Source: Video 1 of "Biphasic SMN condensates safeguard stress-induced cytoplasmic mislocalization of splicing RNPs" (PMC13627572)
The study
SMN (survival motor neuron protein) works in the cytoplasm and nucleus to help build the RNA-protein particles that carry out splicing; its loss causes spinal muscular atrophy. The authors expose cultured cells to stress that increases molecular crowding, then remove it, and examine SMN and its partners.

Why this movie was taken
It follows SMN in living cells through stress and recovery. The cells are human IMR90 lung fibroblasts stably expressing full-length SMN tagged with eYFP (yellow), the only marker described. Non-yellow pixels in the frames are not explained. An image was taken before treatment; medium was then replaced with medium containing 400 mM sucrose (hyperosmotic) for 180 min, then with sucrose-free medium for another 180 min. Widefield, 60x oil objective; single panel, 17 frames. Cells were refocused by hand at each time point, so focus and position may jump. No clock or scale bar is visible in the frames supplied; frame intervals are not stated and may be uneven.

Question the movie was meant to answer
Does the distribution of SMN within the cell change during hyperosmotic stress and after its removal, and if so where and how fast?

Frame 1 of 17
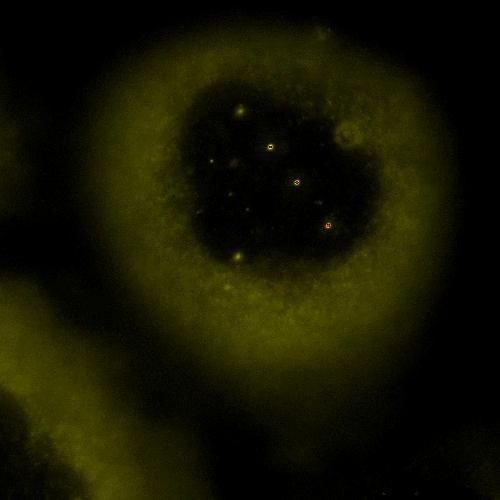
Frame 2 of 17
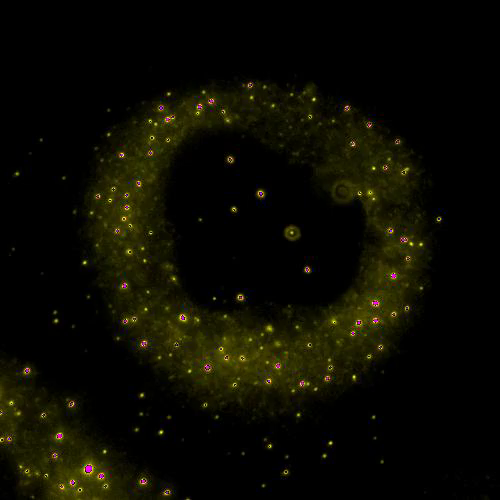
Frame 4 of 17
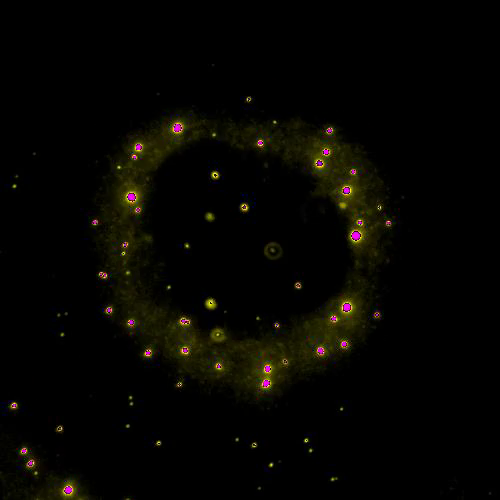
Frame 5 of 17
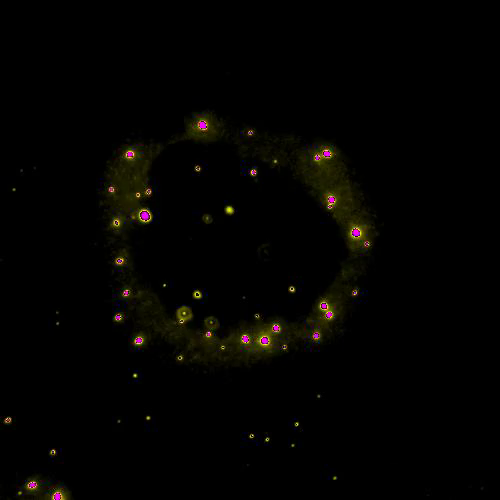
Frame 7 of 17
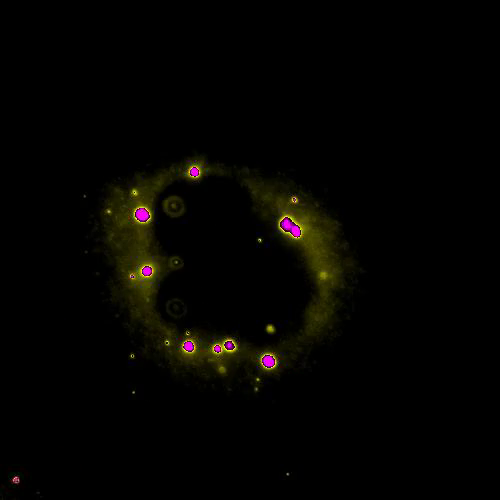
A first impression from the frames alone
Diffuse cytoplasmic SMN condenses into many granules by the first post-baseline image, then coarsens to a few large ones. Seen: a smooth haze in frame 1 becomes more than a hundred puncta in frame 2, and by frame 7 fewer than ten large granules and some remnants surround the nucleus. The neighbour also forms granules in frame 2. Established: hyperosmotic water loss concentrates macromolecules and can drive condensation. Inference: SMN or a host complex demixes everywhere at once, then coarsens by fusion or by exchange of material. Some loss from the focal plane cannot be excluded.

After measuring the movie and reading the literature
SMN droplets form under stress, then merge
In one cell followed through concentrated sugar, the evenly spread SMN protein gathered into about a hundred small droplets that then became fewer and larger, with signs of merging, just as the source paper reports.

Three tests this claim would need cannot be run: there are no z-stacks, no eYFP-only or medium-change movie, and the sucrose movie offers one measurable cell. Within those limits the observation holds, and the source paper already states it.

SMN starts as a cytoplasmic haze with sharp bodies over the nucleus, so frame 1 is not merely blurred. In the main cell, cytoplasmic blobs go from 4 to 99 between frames 1 and 2, then to 18 by frame 7, as mean area rises from 19 to 104 pixels. Fewer and larger holds at four of four thresholds. Whether the first count exceeds one hundred depends on threshold: 63 to 121.

Several measurements limit the story. Total granule area between frames 2 and 7 changes by -28% to +56% depending on threshold, so it is only roughly conserved; from frame 7 to 8 it falls at all four thresholds. Retraction and manual refocusing probably remove some granules from view. The neighbour cell forms granules, but its sizes do not rise consistently while it leaves the field. Bright cores are clipped and the images bleach-corrected.

The mechanical-stress movie gives a partial repeat. Spots across the field rise from 96 to 435, then fall to 350 while enlarging. Mean size grew in six of seven regions; numbers declined clearly in three and mildly in two, mostly rose in one, and one lost spots without growth. Thus coarsening is common there, not universal.

Fusion is seen in few events. In the main movie a touching pair in frames 6-7 is followed by one round granule in frame 8, identity inferred. In the other movie two spots with summed brightness 16,516 become one object of 16,692, dumbbell-shaped and later rounder, although the pair had also appeared joined one frame before separating. Fusion is therefore supported, but its share relative to material exchange is unmeasured. Crowding as the cause, and a liquid state, come from the paper's experiments and established knowledge, not from these pixels.

The paper says unmixing starts instantly, many droplets exist by 5 min, and small droplets become fewer by fusing. It shows endogenous SMN condensing, separate from G3BP1, and DMSO sensitivity. Main Fig. 1 was not available; all six supplementary PDFs were viewed. Elsewhere, ASK3 condensates fuse and decline under hyperosmotic stress, and such condensation is a known class. Nothing remains as new except approximate numbers.

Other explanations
1. Focal-plane loss and retraction explain the falling number: 20% as major contributor, under 5% alone. For: manual refocusing, out-of-focus rings, shrinking footprint, lost peripheral spots, frame 7-8 drop, summed area -28% at the lowest threshold. Against: it does not enlarge granules; size grew in 6 of 7 regions of the other movie, though one region there lost spots without growing, as focus loss would give. The decisive z-stack does not exist.
2. Frame 1 only looks smooth through focus or display: 3%. For: thick hazy cytoplasm. Against: sharp nuclear spots in frame 1; diffuse cytoplasmic SMN in fixed untreated cells.
3. Material exchange (ripening) dominates: 30%. For: small spots fade, few fusions followed. Against: the intensity-additive merger. Not separable from fusion here.
4. Tag or overexpression alone: 3%. Against: endogenous SMN forms bodies. For a partial effect: endogenous bodies at 180 min are many small dots or needles, not a few large droplets.
5. Ordinary stress granules: under 5%. The paper reports no G3BP1 overlap; not tested in the movie.

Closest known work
PMC13627572 (source; main text opened): the same finding in the same movie, including fusion. Nothing is left as new beyond rough counts and sizes.
PMC7921423 (opened at passages): ASK3 under hyperosmotic stress; condensates fuse and decline in number over several dozen minutes; different protein.
PMC7948973 (opened at passages): many proteins condense in about 10 s under hyperosmotic stress; SMN not found in the passages shown.
PMC12262303 (opened at passages): DCP1A hyperosmotic condensates, about their motion.
PMC9684302 (opened at passages): purified SMN droplets fuse in vitro; no osmotic stress in the passages read.

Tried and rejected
First cytoplasm mask failed from frame 5, replaced in a check. Strict conservation of condensed area rejected after the threshold test (-28% to +56%). Haze depletion rejected as a measure: bleach correction, thick baseline, saturation. Neighbour rejected as a size replicate. Growth-law fit not attempted: times unknown. Universal number decline in the other movie rejected: not in all 7 regions. Fig. 1 not obtainable.

